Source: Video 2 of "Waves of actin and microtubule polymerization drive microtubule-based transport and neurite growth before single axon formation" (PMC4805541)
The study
The authors culture hippocampal neurons from embryonic day 18 rat brains and film them at an early stage, when a neuron has several immature neurites and none has yet been specified as the axon. They ask how the actin and microtubule cytoskeletons behave in these neurites, and how this relates to transport and neurite length.

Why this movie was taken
It is part of the basic description of actin in untreated neurons, before any drug or other perturbation. The neuron expresses F-tractin-mCherry, a fluorescent marker that binds filamentous actin; brighter signal means more of the marker at that place. There is one greyscale panel, with a clock in minutes at top left and a scale bar at bottom right. The text places this imaging on the first day in culture. Images were collected every 5 min, and the printed clock runs from 0 to 670 min (135 frames). Scale bar 30 µm.

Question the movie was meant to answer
How does the distribution of filamentous actin change over time in the cell body and neurites, and how does it relate to changes in the neurites?

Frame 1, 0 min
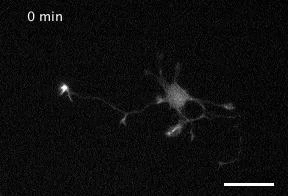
This young hippocampal neuron has a cell body and several immature neurites, each ending in a growth cone. Microtubules form the core of a neurite and carry its motor-driven transport, while actin filaments concentrate at the growth cone, where polymerisation at the leading edge, myosin-driven retrograde flow and disassembly compete to set whether the tip advances or withdraws. F-tractin-mCherry reports only the actin side; microtubules and transport are invisible here. The movie asks whether each neurite keeps its share of F-actin or whether that share changes over hours, and whether such changes accompany growth or retraction.

At the start, F-actin is distributed unequally among the tips. The longest neurite, roughly 65 µm along its path, has a compact, intensely labelled growth cone on a faint shaft, with a small side branch midway. A broader tip beneath the cell body holds a bright streak, probably bundled filaments, while the other tips are much dimmer. The cell body's diffuse signal probably includes unbound marker and its greater thickness. Thin processes also enclose a gap beside the cell body, and one seems to continue as a faint, curving neurite. One frame cannot show whether the rich tips are advancing, and greater length alone does not make the longest neurite an axon.

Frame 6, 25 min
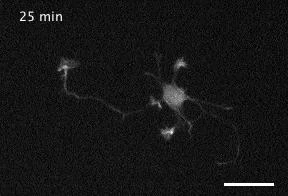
The neuron redistributes F-actin among its neurites within minutes, and two tips respond differently. The longest neurite's growth cone stays compact for about 10 min, then spreads, turns sharply and advances roughly 13 µm, mostly in the last 10 min, leaving a narrow shaft behind. As it spreads it becomes less intense, probably because filaments occupy a broader, thinner lamella; F-actin loss is also possible. Its side branch shrinks early.

At the cell body margin, an F-actin streak appears by 10 min and becomes a small ruffle by 20 min, as the short upper neurite's tip brightens and then fans out with little net lengthening. A travelling actin wave could link these events, but I cannot trace one continuously; local assembly is equally possible. Meanwhile, a neurite on the opposite side from the longest one shoots out a thin, labelled tip by 5 min, then dims and withdraws to about its starting length.

The broad tip beneath the cell body remodels without clear advance, so abundant F-actin does not guarantee growth.

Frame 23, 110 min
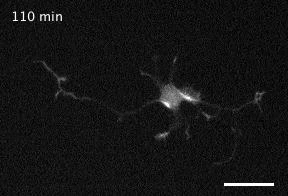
The neuron now sends F-actin outward in pulses, and neurites lengthen when a pulse reaches the tip. This strengthens the travelling-wave reading. On the side opposite the longest neurite, F-actin fills the neurite's base at 70 min as a labelled fan crosses its shaft. By 80 min a bright growth cone sits at the tip, and by 95 min the neurite has branched and advanced, ending roughly 20 µm longer than at 25 min. The fan covers about 18 µm in 10 min, similar to actin waves in other hippocampal cultures (2-3 µm/min, PMC5741660), probably propagated by directional filament turnover. A second fan reaches mid-shaft at 95 min, but by 100 min the label lies on the curving process, so a pulse can be diverted from the tip.

The upper neurite behaves similarly but transiently: its base and shaft brighten at 45 and again at 55 min, its tip extends about 14 µm by 75 min, then it dims and withdraws.

The longest neurite's growth cone forks. One branch advances until about 70 min, then slips back slightly, thin and dim. The other shrinks, regrows as a bright-tipped arm about 20 µm long at 85-100 min, then collapses to a stub by 110 min. By 110 min new F-actin streaks mark the bases of both long neurites, possibly new waves.

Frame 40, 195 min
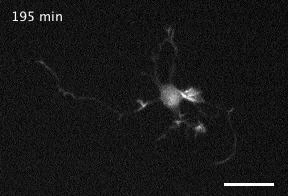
The neuron splits one F-actin pulse between two neurites, and only one of them grows. By 125 min the streak at the longest neurite's base has become a fan across that side of the cell body, and by 135 min the fan has parted. One part runs about 20 µm out along the longest neurite's shaft, at roughly 2 µm/min, then fades by 145 min while the tip stays put. The other enters a neighbouring upper neurite, previously faint, and forms an intense growth cone by 140 min. That tip thins and extends about 20 µm by 165 min, probably as the arriving wave drives leading-edge polymerisation. Another fan marks the second upper neurite's base at 165 min, fills its shaft at 170 min and reaches its tip by 175-180 min, where the two neurites meet. Both are dim by 195 min, with most of the length retained.

The neurite opposite the longest one withdraws nearly 20 µm, losing its earlier gain, although a pulse streaks along its shaft at 155 min. At the branch point this F-actin turns into the curving process by 160-165 min, so delivery to the tip, rather than fan formation, probably matters. The broad tip beneath the cell body also dims and thins. At 195 min, a labelled fan sits on the longest neurite's proximal shaft, probably a new wave.

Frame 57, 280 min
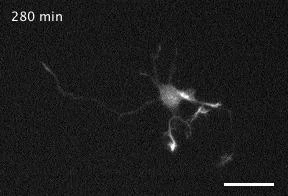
Most of the F-actin activity now passes through the neurites beside and beneath the cell body, and tips left without it stall or withdraw. A broad fan beneath the cell body at 210 min gives way to a compact one on an adjoining shaft, about 15-20 µm from the cell body by 240 min. From 250 to 265 min this F-actin appears to turn back along the looped process at roughly 1.5 µm/min and forms an intense growth cone on a lower branch. That tip advances about 10 µm by 280 min, trailing a labelled shaft. Overlap leaves some links uncertain, but a wave following the loop, then leading-edge polymerisation, is the likely explanation.

One upper neurite's base flares at 240 min, and its bright tip extends by 250 min, then dims; by 280 min both upper neurites end roughly 10 µm short of their former meeting point, so pulse-driven growth is reversible.

The fan on the longest neurite's proximal shaft is gone by 210 min, and no lengthening follows, so that wave probably dissipated. On the opposite side, a shaft fan at 265 min reaches the branch point at 270 min but buys only a brief, dim extension. A fresh fan and a bright tip mark that neurite at 280 min, while the faint curving process carries a diffuse distal fan without clear growth.

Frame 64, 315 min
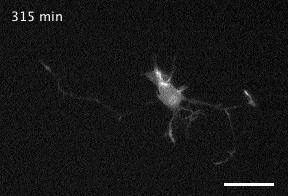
The neuron sends F-actin pulses into the neurite opposite the longest one, and its tip jumps outward on the second attempt. The fan at that neurite's base at 280 min shrinks to a small ruffle at the cell body, but F-actin already on the shaft gives a bright tip near the branch point at 290 min. The tip then probes roughly 13 µm outward as a dim extension at 295-300 min and withdraws by 305 min. Meanwhile F-actin flares along the cell body's lower margin at 300 min, marks the neurite's base at 305 min, and lies near its distal branch point at 310 min. By 315 min an intense tip sits about 20 µm beyond its 280 min position, most of that gained in the last 5 min. This sequence suits a wave moving at roughly 3 µm/min, though local assembly at the branch point could contribute.

The faint curving process is clearly a branch of this neurite; it is labelled along its length at 285 min but gains no length. The lower neurite sprouts a bright side branch by 285 min, which is largely lost by 300 min, and its main tip dims and shortens slightly. At 315 min a new fan lights the upper neurites' bases, possibly the next wave.

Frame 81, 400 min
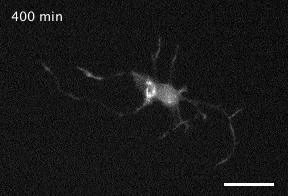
A single F-actin pulse now appears to feed several neurites at once. The fan at the upper neurites' bases at 315 min did turn into delivery: by 330 min intense growth cones tip one upper neurite and a short process beside it, toward the longest neurite. The upper neurite's gain is mostly lost by 360 min. The short process pauses, then shoots forward nearly 20 µm between 365 and 370 min. A thin F-actin streak marks its base at 380 min, a patch brightens its shaft at 385 min, and F-actin lies near its tip at 400 min, with the neurite now about 50 µm long, roughly 40 µm gained. This suits a second wave arising at the cell body margin.

A fan at the base of the neurite opposite the longest one at 330 min reaches the branch point by 340 min and precedes bright tips at 345-350 min. The parent tip gains roughly 17 µm by 355 min and a new distal branch appears, but the branch is transient and the parent tip withdraws about 20 µm after 360 min. Another fan on that shaft at 380 min labels both branches at 385 min without stopping the withdrawal.

From 370 to 400 min, F-actin shifts around the cell body margin to the longest neurite's base, perhaps as one circulating wave. The longest neurite's tip, still without delivery, stays put.

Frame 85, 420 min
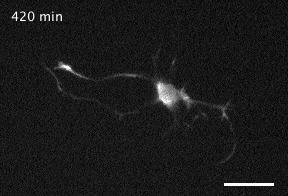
The neuron splits one F-actin pulse between two neurites, with unequal results. The F-actin at the longest neurite's base spreads by 405 min into an arc spanning that base and its upper neighbour's. By 410 min the arc has become two separate fans, one on each shaft, which strongly favours a branching wave.

The neighbour's tip first withdraws more than 10 µm by 405-410 min, undoing part of its recent gain. Its fan then covers roughly 20 µm by 415 min, and by 420 min an intense growth cone ends about 14 µm beyond the 400 min position, making this neurite about 60 µm long. The wave probably restores leading-edge polymerisation there.

On the longest neurite, the smaller fan reaches the proximal bend at 415 min, stretches along the shaft and fades. Its tip has not advanced, so the pulse may have dissipated or not yet arrived.

Opposite, F-actin fills the neurite's base and proximal shaft at 415 min, then splays at its branch point by 420 min, probably another wave. The lower neurites dim.

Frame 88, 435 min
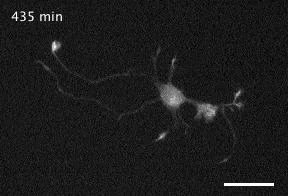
The neuron launches a stronger F-actin pulse into the neurite opposite the longest one, emptying the cell body margin as it leaves. The branch-point splay of 420 min disperses by 425 min, when an intense streak occupies the base. By 430 min F-actin forms a spiky fan about 10 µm farther out, the spikes probably filopodia, and by 435 min it broadens and dims without moving much. Two bright tips now cap the distal branch, yet they lie almost 20 µm ahead of the fan, so an earlier pulse or local assembly probably fed them.

The longest neurite's upper neighbour turns and advances about 13 µm by 425 min, then stalls for 10 min with a compact F-actin-rich growth cone, so delivery powers a brief jump. The longest neurite's distal end brightens modestly at 430 min and its tip gains a few micrometres, perhaps from a weakened remnant of its 410 min fan. A lower neurite regains a bright tip by 435 min.

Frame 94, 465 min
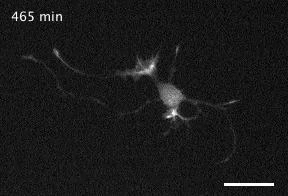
The neuron routes F-actin pulses among its processes, so a pulse leaving the cell body need not reach the tip it seemed bound for. The fan described at 435 min as entering the neurite opposite the longest one instead turns into the process looping around the gap by 445 min and follows it back to the cell body's underside by 465 min. Directional filament turnover on a curved track probably explains this, although a separate base streak at 445-450 min may have joined it. Without delivery, that neurite's tip gains about 9 µm by 440 min and loses it by 460 min.

At 460 min a new fan occupies the base of the longest neurite's upper neighbour; by 465 min it is spiky and reaches along the shaft, its front advancing at about 3 µm/min. That neurite's tip forked at 440-445 min, then lost the extra arm, with no net growth yet.

The longest neurite jumps about 14 µm by 445 min, then keeps roughly 8 µm of it. No wave can be followed to its tip; a streak on its proximal shaft at 445 min vanishes within 5 min. A weak remnant of the 410 min fan may have arrived before the jump, and the neighbour's F-actin-rich extra arm meets its distal shaft at 440-445 min, so this growth argues only weakly against waves as a requirement.

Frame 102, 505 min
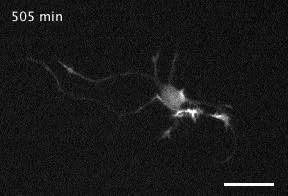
The neuron splits two successive F-actin pulses among its processes, and delivery buys only short-lived growth. By 470 min the spiky fan at the base of the longest neurite's upper neighbour has divided. One part enters a short upper process, whose bright tip peaks at 480 min, then dims and withdraws roughly 9 µm. The other runs along the neighbour's shaft at about 3 µm/min and brightens its distal end by 480 min, yet that tip has retracted roughly 8 µm and stays back. Arrival at a distal shaft is therefore insufficient for advance, perhaps because retrograde flow or weak adhesion offsets polymerisation.

F-actin also flares at the opposite margin at 470 min, fans across that neurite's base by 480 min and reaches its tip at 490 min. The tip advances about 10 µm, then loses most of it by 505 min. A second fan there at 490 min probably turns into an adjoining process, reaching the curving branch's base by 505 min. Beneath the cell body, a compact F-actin mass spreads along the loop. A streak enters the longest neurite's base, perhaps another wave.

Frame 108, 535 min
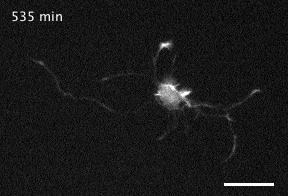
The neuron delivers F-actin to two neurites while a third withdraws without delivery. The mass beneath the cell body appears to split by 515 min, one part staying at the lower margin and the other joining the base opposite the longest neurite. It streaks along that shaft at 520 min, becomes a spiky fan at the branch point by 525 min, having moved at about 3 µm/min, and reaches the tip, which ends roughly 20 µm beyond its 505 min position. Meanwhile the curving branch gains no clear length, although the fan at its base forks and disperses.

The longest neurite's upper neighbour retracts roughly 25-30 µm, mostly from 510 to 520 min, probably as actomyosin contraction or weak adhesion outweighs polymerisation. A fan at its base at 525 min instead feeds the short upper process, whose intense growth cone then bends and advances about 8 µm.

The streak at the longest neurite's base never travels outward, contrary to my suggestion, and its tip makes no net gain. By 535 min new F-actin ruffles mark the cell body's upper and opposite margins.

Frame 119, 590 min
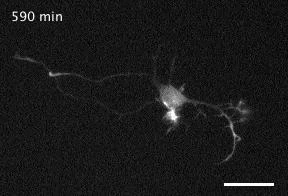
The neuron sends an F-actin pulse into the longest neurite's upper neighbour, which recovers the length it lost before 535 min. A fan fills its distal shaft at 545 min, while the tip has slipped back slightly; by 560 min an intense growth cone has advanced roughly 40 µm, at nearly 3 µm/min, so wave and tip probably travel together. It stops at the longest neurite's shaft, perhaps through contact or because the wave is spent. A second shaft streak at 580 min brings no further gain. The longest neurite's distal end brightens from 570 min and its tip ends about 10 µm farther out, but I cannot trace F-actin crossing between them.

Opposite, one pulse reaches the branch point at 545 min and builds a transient branch as the previous tip withdraws. By 590 min later pulses apparently split: F-actin labels the curving branch, and a spiky growth cone splays nearby.

The short upper process extends about 9 µm by 545 min, then dims and withdraws. Beneath the cell body, repeated fans accompany no lower-neurite growth.

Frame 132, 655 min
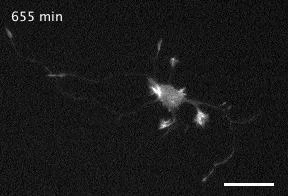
The neuron sends a strong F-actin pulse into the neurite opposite the longest one and divides it at the branch point. The label on the curving branch first reaches its tip at 595 min, adding about 6 µm that is lost by 600 min. A fan at the neurite's base at 600 min becomes an intense streak along the proximal shaft by 610 min and splays at the branch point at 615 min. By 620 min the distal branch is re-labelled and extended, while a compact patch sits on the curving branch, having travelled at 3-4 µm/min. That branch's tip had already pushed out about 14 µm as a thin, dim process by 615 min, ahead of the patch, then partly withdrew. When F-actin arrives at 625-630 min it becomes a bright growth cone near the same point and stays there to 655 min, so the pulse probably restores and holds an extension it did not start. The distal branch soon dims.

A second fan at 635 min appears to feed a short side process, whose growth cone stays intense without clear lengthening. A fan on the upper process nearer the longest neurite reaches its tip by 645 min, adding roughly 10 µm; its companion brightens without advancing.

The longest neurite turns and gains about 15 µm, mostly from 610 to 620 min, again without a traceable wave. At 655 min a new fan marks its upper neighbour's base.

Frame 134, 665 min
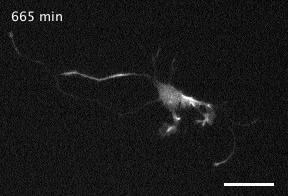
The neuron sends the F-actin pulse at the base of the longest neurite's upper neighbour out along the shaft. By 660 min the margin there has emptied and a fan with an intense shaft streak sits almost 20 µm farther out, a speed near 4 µm/min. By 665 min F-actin stretches along the shaft to the distal end, probably as the wave disperses. That tip still lies roughly 8 µm behind its 655 min position, so advance has not followed yet.

On the opposite side, a margin ruffle compacts by 660 min, then F-actin fills that neurite's base and proximal shaft, probably a new wave. The side process's growth cone extends filopodia without clear lengthening. The curving branch, now dim, withdraws about 12 µm by 660 min, so F-actin delivery held its extension for only about half an hour.

Both upper growth cones collapse to thin, dim tips. A small F-actin patch appears on the lower process's shaft, perhaps another pulse.

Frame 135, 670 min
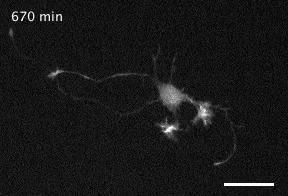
The neuron completes delivery of F-actin to its longest neurite's upper neighbour, and this time growth follows. The label stretched along that shaft at 665 min has dimmed, while a compact growth cone has brightened at the tip and advanced about 7 µm, roughly regaining the length just lost. Leading-edge polymerisation by the arriving wave probably drives this.

Opposite, F-actin leaves the cell body margin and gathers as a spiky fan about 12 µm farther out, overlapping the side process's growth cone, so a merger is likely. The distal branch beyond it withdraws roughly 8 µm, and the curving branch stays put. Beneath the cell body, the lower shaft patch disappears as its growth cone becomes intense and sprouts filopodia, supporting a short-range pulse, without clear lengthening.

The longest neurite's tip barely moves. Overall, F-actin pulses favour brief outgrowth, but neither guarantee it nor account for all of it.

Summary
This young neuron sends F-actin outward in recurrent pulses rather than giving each neurite a fixed share. Label gathers as a fan at the cell body margin or a neurite base, travels along the shaft at about 2-4 µm/min and may reach the tip, where polymerisation probably pushes the membrane forward. Microtubules and motor transport, unseen here, presumably help decide what lasts.

The neurite opposite the longest one received pulses from 70-95 min onward, with clear jumps at 310-315 and 520-535 min, but often withdrew afterwards. The longest neurite's upper neighbour began as a short process, shot out from 365 min, retracted 25-30 µm before 535 min, regrew about 40 µm by 560 min and ended near 70 µm. Pulses also split (130-135, 410 min), turned into the loop (445-465 min) or the curving branch (95-100, 155-165 min), or faded. The longest neurite lengthened from about 65 to 110 µm. Pulses that entered it at 125-135 and 400-415 min could not be followed to its tip.

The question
The movie answers this partly. The distribution is clear: F-actin shifts between cell body and neurites within minutes, so the bright tip at 0 min is dim by 280 min while other processes brighten, and 435, 535 and 670 min each show a different pattern. Another movie of this study shows similar patches travelling in a neuron with a membrane marker, so they are not peculiar to F-tractin. The relation to growth is looser. Arrival at a tip often accompanies a 10-20 µm advance or more (310-315, 415-420, 545-560 min), and withdrawal commonly follows dimming. But shaft arrival at 480 min brought no advance, the curving branch extended by 615 min before its pulse arrived, and the longest neurite grew at 610-620 min without a traceable wave. Five-minute sampling, overlapping processes, one neuron and no perturbation leave causality open.

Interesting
1. The upper neighbour's tip withdrew just before or during wave approach (405-410, 470-480, 545, 655-660 min). This fits published work, where growth cones retract 15-20 µm to meet a wave and blebbistatin abolishes the pull (PMC5741660), so myosin II contraction is probable here too. What remains open is why the rebound ranges from none (480 min) to about 40 µm (560 min). Test: image labelled myosin II and adhesions with F-actin, and relate rebound to wave size.

2. Waves divide or turn at junctions (130-135, 155-165, 410, 445-465 and about 620 min), so routing may decide which neurite receives F-actin. Fairly sure of splitting, less of the turn around the loop. Test: image every 30 s with a membrane marker, and guide neurites on Y-shaped micropatterns of varied branch width.

3. The longest neurite's growth may depend more on microtubule-driven transport or persistent low-level actin assembly than on waves; elsewhere, neurites elongate steadily without waves (PMC5741660). Two of its advances (440-445 and 565-590 min) also came as its neighbour's F-actin-rich tip met its shaft, so contact might contribute. Tentative, since faint waves could be missed. Test: image a volume marker, microtubule plus ends and F-actin together, apply low-dose nocodazole locally, and keep the neurites apart on micropatterns.

